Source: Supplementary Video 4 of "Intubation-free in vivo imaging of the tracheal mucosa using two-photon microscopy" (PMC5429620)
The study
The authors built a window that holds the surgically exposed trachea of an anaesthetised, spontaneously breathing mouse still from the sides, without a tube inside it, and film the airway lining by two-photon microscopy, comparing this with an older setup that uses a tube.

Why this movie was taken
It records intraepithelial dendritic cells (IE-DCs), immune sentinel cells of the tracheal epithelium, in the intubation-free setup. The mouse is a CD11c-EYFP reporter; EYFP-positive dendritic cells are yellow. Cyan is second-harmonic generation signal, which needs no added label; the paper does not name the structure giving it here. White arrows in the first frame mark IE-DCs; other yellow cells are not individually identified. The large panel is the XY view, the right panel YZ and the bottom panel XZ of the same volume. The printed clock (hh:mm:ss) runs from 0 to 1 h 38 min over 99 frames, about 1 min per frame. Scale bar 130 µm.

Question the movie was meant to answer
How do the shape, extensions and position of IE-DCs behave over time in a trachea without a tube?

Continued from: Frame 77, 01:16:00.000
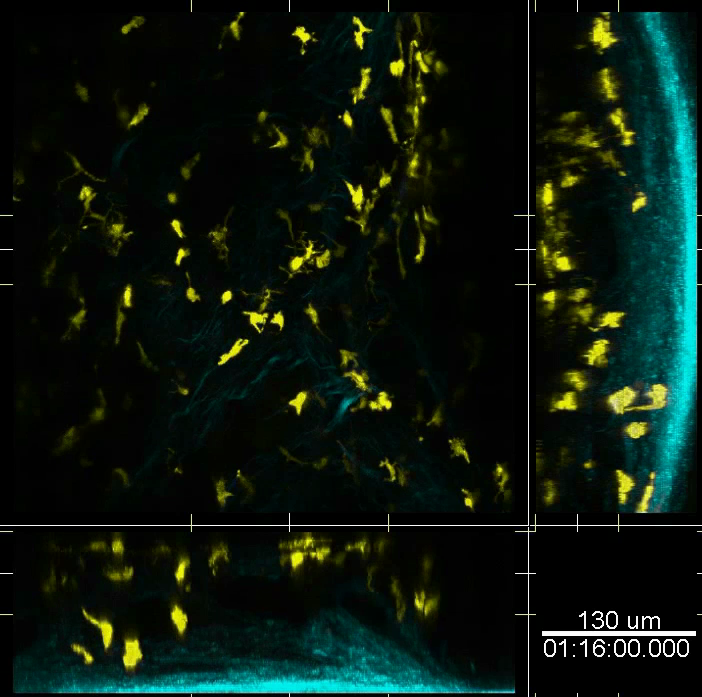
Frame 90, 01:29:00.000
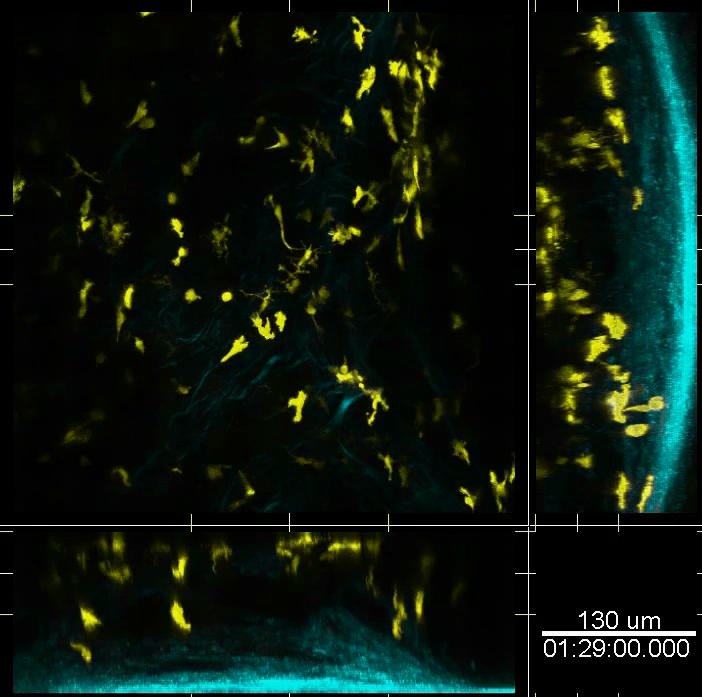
Visitors have now cleared the central star-shaped IE-DC on two sides, leaving the resident in place. One bright body moves off from about 01:19 and draws out into a cell some 45 µm long, with its thin rear still reaching back to the edge of the IE-DC's arms; a dimmer one leaves on the other side by 01:25. Both can be followed from minute to minute, which supports roaming cells passing a resident rather than the IE-DC moving its own body. The IE-DC that remains has long, forked arms, reaching about 35 µm on one side, instead of its original even star.

Near the cell-rich margin, the former ruffled group separates further. Its lower member spreads into a lobed shape by 01:25 and ends about 35 µm from the three-armed upper one, further evidence against fusion. Nearby, a slender signal lengthens, then resolves by 01:25 into two spindles in line, probably cells guided by a shared matrix or vessel track.

In the deep matrix, the two lobes stay joined, so that strand lasts longer than most tails here. Another deep cell flattens and leaves the side view, having moved out of the sampled slice or depth.

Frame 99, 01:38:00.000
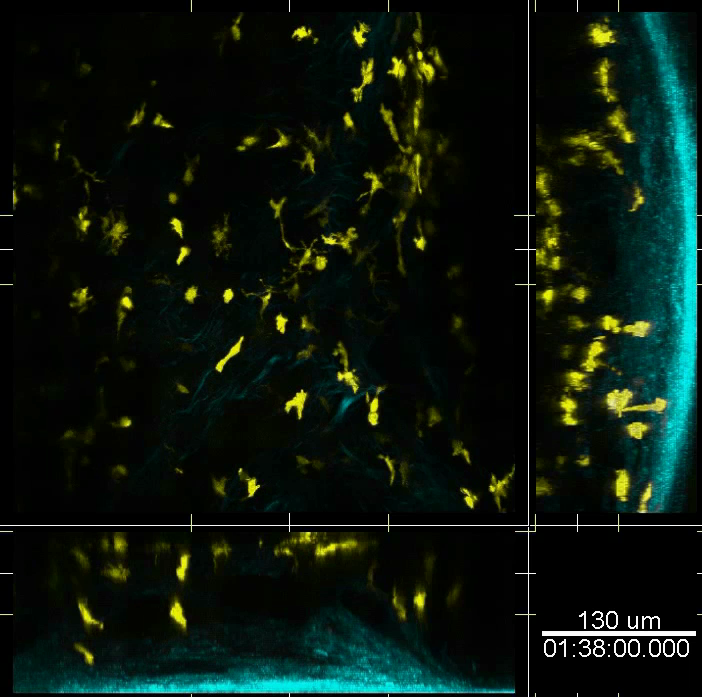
A roaming EYFP-positive cell now descends toward the deep matrix, showing how such cells can vanish from plan view without dying or leaving the tissue. Below the central IE-DC, one of two neighbouring cells dims abruptly at 01:32, shrinks to a sliver and is gone by about 01:38. Over the same minutes, a bright mass at the matching side-view position splits, and one part moves roughly 20-25 µm toward the second-harmonic band. This is probably the same cell, crawling between layers.

Near the cell-rich margin, a spindle gathers its mass at one end and loses its tail in the last minutes, consistent with rear contraction. Beside the fibre bundle, touching cells part again. The strand-linked deep lobes persist, favouring one stretched cell.

A compact cell climbs back some 25 µm from 01:31 to lie beside the central IE-DC by the end; it is probably the dimmer visitor that left it minutes earlier. The IE-DC's long, forked arms remain at their site. Across 98 minutes, the marked IE-DCs mostly stay resident while remodelling their processes, with one slow body shift in the lowest cell, although this movie alone cannot show what a tube would change.

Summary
The tracheal mucosa houses two EYFP-positive behaviours: residence and roaming. Branched IE-DCs form a flat network in the layer farthest from the second-harmonic band, presumably at the base of the epithelium. In earlier mouse trachea imaging, such cells moved less than 1 µm per minute and probed with arms that never entered the lumen (PMC4366375). Mostly deeper, compact cells, perhaps DCs or macrophages, patrol the tissue, probably by cycles of actin protrusion and rear contraction.

Compact cells reshaped by 00:05 and were crawling in different directions by 00:20. Near the cell-rich margin, a cluster formed by 00:24, then split by 00:34. One compact cell reached the central star-shaped IE-DC by 00:37 and passed on at about 6 µm/min by 00:42, apparently beneath its arms. Another lay across the IE-DC from 01:06, close to its own layer, and visitors cleared it by 01:25. From about 01:10, cells or protrusions also moved toward the deep matrix. The IE-DCs mostly held their sites, with one exception: between 00:13 and 00:27 the lowest slid its body about 20 µm along its own process.

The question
The movie answers this largely. After correction for a shared tissue drift of about 7 µm, four of the five arrowed IE-DC bodies stay within a few micrometres over the first 48 minutes and occupy the same sites later. The lowest relocates slowly, at about 1.5 µm/min, and loses its lower branch; its neighbours do not share the shift, so this is its own movement. Processes remodel in all five. Most strikingly, the central cell keeps an even, 40 µm star for 45 minutes, then from about 00:52 grows a long upper arm and forked lower arms that reach about 35 µm from the body. Stable residence with active probing is therefore well supported. By 01:38 arms look fainter, but second-harmonic signal, which does not bleach, has also fallen to about a third, so dimming is not evidence of retraction. This movie has no intubated trachea. In the paper's companion comparison (Supplementary Video 6), an IE-DC in an intubated mouse loses its extensions and shrinks from about 80 to 30-40 µm across by 60 minutes; one cell pair cannot prove the cause.

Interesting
First, roaming cells repeatedly pass IE-DCs without displacing them (00:37-00:42, 01:06-01:29). They may share paths, or exchange signals or antigen. Passage is fairly certain; contact is not. The central IE-DC's remodelling began as a dim visitor lay beneath it, which may be coincidence. Two-colour labelling of single cells, with labelled basement membrane and inhaled fluorescent antigen, would test this.

Second, elongated EYFP-positive cells remain lined up along the cell-rich margin from 00:00 to 01:38, although individuals change. A vessel, nerve or matrix edge may guide them. The alignment is clear; its cause is a guess. Labelling vessels and nerves, then blocking adhesion or chemokine receptors, would help.

Third, some deep matrix signals stay nearly fixed in side view throughout, while other cells move between layers; strand-linked lobes persist to 01:38. Residents, probably macrophages, might coexist with migrants. I am moderately sure they are stationary, but not of their identity. Macrophage and DC markers would separate them, and photoconverting single cells would show whether the linked lobes belong to one cell.

